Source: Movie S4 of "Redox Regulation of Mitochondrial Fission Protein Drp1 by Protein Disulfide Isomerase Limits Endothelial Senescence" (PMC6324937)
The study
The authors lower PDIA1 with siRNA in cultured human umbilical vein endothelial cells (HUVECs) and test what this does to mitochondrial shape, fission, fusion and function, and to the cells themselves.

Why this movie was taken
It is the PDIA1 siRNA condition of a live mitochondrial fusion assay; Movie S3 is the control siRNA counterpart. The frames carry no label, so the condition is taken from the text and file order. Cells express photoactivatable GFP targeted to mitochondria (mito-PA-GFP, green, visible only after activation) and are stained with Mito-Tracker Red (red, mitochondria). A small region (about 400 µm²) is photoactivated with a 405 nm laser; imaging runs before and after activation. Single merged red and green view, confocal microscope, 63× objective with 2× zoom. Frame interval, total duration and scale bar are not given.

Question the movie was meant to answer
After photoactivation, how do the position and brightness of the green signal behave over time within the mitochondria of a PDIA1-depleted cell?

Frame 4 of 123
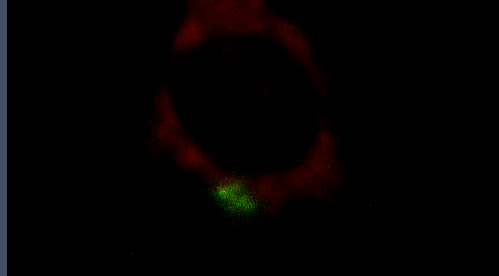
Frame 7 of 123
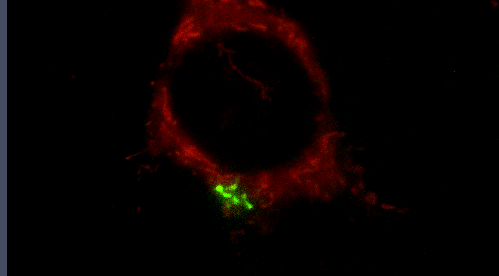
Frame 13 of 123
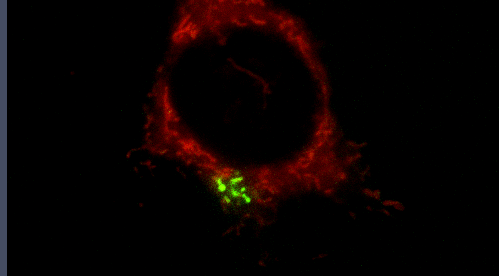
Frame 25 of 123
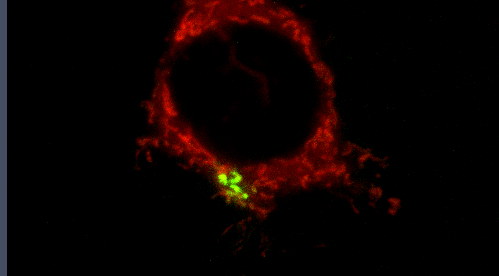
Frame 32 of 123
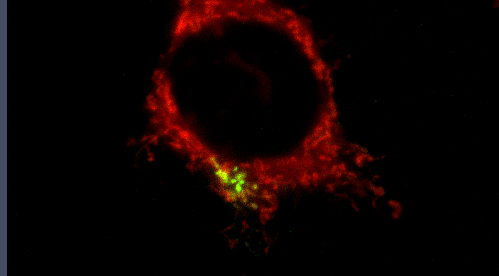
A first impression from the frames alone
Labelled mitochondria progress from beads to short rods to slender threads, as if recovering from an early fragmented state. Seen: the labelled bodies are mostly round beads at frames 7-25, include distinct short rods around frames 55-73, and include slender threads from about frame 82. At the end they look thread-like and branched, with one compact bead. Focus varies, but sharp frames in each period (13, 60, 95, 123) show different predominant shapes. The notes describe individual changes but do not join them into a trend. Inference: the start may be a transient stress shape from the 405 nm pulse or dye illumination, followed by re-elongation through fusion. If so, the assay's starting point is partly disturbed and this cell can still rebuild tubules. The accompanying fall in the PA-GFP to MitoTracker ratio fits local fusion, though bleaching and unfolding also lower concentrated signal. Summary item 1 raises light damage but not recovery.

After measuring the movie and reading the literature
One late thread, not a recovering mitochondrial network
In the one PDIA1-depleted cell filmed, the light-tagged mitochondria look plump early and partly thread-like later, but up to the last minute most of the lengthening is one thread that appears at about 13 minutes, and nothing seen shows that the activating light broke the mitochondria or that they recovered.

The claim is that light-tagged mitochondria pass from beads to rods to threads, as though the 405 nm pulse had broken them and they then rebuilt. The decisive tests (z-stacks, pulse dose, no dye, blocked fusion, a second depleted cell) cannot be run here: there is one labelled group in one cell.

Part of the picture is real. Slender threads are plain at frames 82-104 and 122-123, and labelled bodies look plumper early (6.4 px wide in frames 7-25, 4.3 px in frames 118-123, lenient threshold).

The ordered progression is weaker. Early bodies already include rods and a tubule (frame 8 aspect ratio 3.58). The elongation trend depends on threshold and disappears when whole-image sharpness is controlled, although local sharpness control leaves a modest trend at one threshold of three (0.32). Masking the thread region leaves elongation at 2.05 early and 1.93-2.02 at frames 82-117; only the last six frames rise without it, to 2.79. The thread emerges within two to three frames at 80-82 with labelled signal nearly unchanged, shortens and extends again. That looks more like pulling out, unfolding or entry into the plane than steady regrowth, but the mechanism is untested. Early frames are soft and clipped; degrading sharp late frames recreates the early width, not the early aspect ratio.

Damage followed by recovery needs whole tubules before the pulse and broken ones after. Red mitochondria in the activated spot have similar shapes in frames 1-2 and 3-13, and the main tubule is present in frames 7-8. One tubule may fall apart between frames 8 and 9, about a minute after the pulse, but crowding leaves this undecided. Unlabelled neighbours do not decide either: one of four regions clearly elongates with sharpness controlled, so a local change remains possible. In the one control movie the tagged group is already long loops at activation, with no bead stage and no consistent trend, as expected if the fragmented start reflects PDIA1 loss (Fig. 3A; Fig. S2).

The paper prints the clump-to-thread change in Fig. 3C without comment and plots only GFP intensity. Full 405 nm power and 700 nM dye make light damage a fair but untested concern. The nearest opened paper, PMC11853634, already reports reversible light-induced beading; PMC5056443 reports regional fragmentation and refusion.

Verdict: shape change partly confirmed, recovery not supported. Most likely ordinary remodelling of one fragmented group, made to look orderly by optics and one conspicuous thread.

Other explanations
Rival 1, purely optical (about 12%). For: early softness and clipping; degrading late frames recreates early width; AR trend vanishes with whole-image sharpness. Against: degraded late frames keep AR 2.5-3.4; threads are real. Rival 2, light-induced beading or fragmentation then recovery (about 10%). For: 405 nm at 100% power with 700 nM dye; 1 visible tubule turns into separate-looking pieces between frames 8 and 9; only 1 of 4 unlabelled regions clearly elongates, so a local change is possible; last six frames longer. Against: 1 event only, about 60 s after the pulse; green bottleneck 0.50, 0.41, 0.27, 0.31 at frames 3, 7, 8, 9 and 0.49-0.51 at 14-15, so neither break nor rejoining is proved; no fragmentation resolved between frames 2 and 3; S3 keeps its loops; imaging light never stopped, whereas the published reversal follows stopping it. Rival 3, actin-cycle-like regional fission then refusion (about 8%). For: minutes timescale, regional. Against: HeLa, no actin marker, 0 individual fusions resolved here.

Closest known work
Nearest, PMC11853634 (opened, passages): dye-loaded fibroblast mitochondria bead under laser light and return to elongated shape when exposure stops. Same: dye, light, beading, reversal. Differs: needs restricted fission, fibroblast-specific, recovery after light off; here fission is reported as raised and imaging continued. Left as new: only the unproved possibility of the same in a PDIA1-depleted endothelial cell during a PA-GFP assay. PMC5056443 (opened, passages): mitochondrial subsets fragment, then regrow and re-fuse in 3-5 min. Same: regional fragmented-to-tubular change. Differs: HeLa, actin-driven, no photoactivation. PMC10998583 (abstract only): thin tails protrude from mitochondria under tension; resembles the thread, not tested here. Lovy 2012 and Karbowski 2014, cited by the paper, were not found by search and not opened.

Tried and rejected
My first draft said unlabelled neighbours drift the same way; with sharpness controlled only 1 of 4 regions clearly elongates, so that is withdrawn. It also called narrowing robust to sharpness; it is threshold-dependent and largely absent before frame 118 without the thread zone. Focus-matched comparison was weak: 19 early, 5 late frames, AR 2.10 v 2.42, width 6.36 v 4.90. Bottleneck test for a break at frames 8-9 was inconclusive. Automatic tracking of the upper rod was noisy; only its visual alternation is used. Skeleton length gave no trend (rho 0.09 to -0.15). Positive check: the AR measure detects the obvious thread (largest body AR 5.7 at frame 84, 7.9 at frame 95).

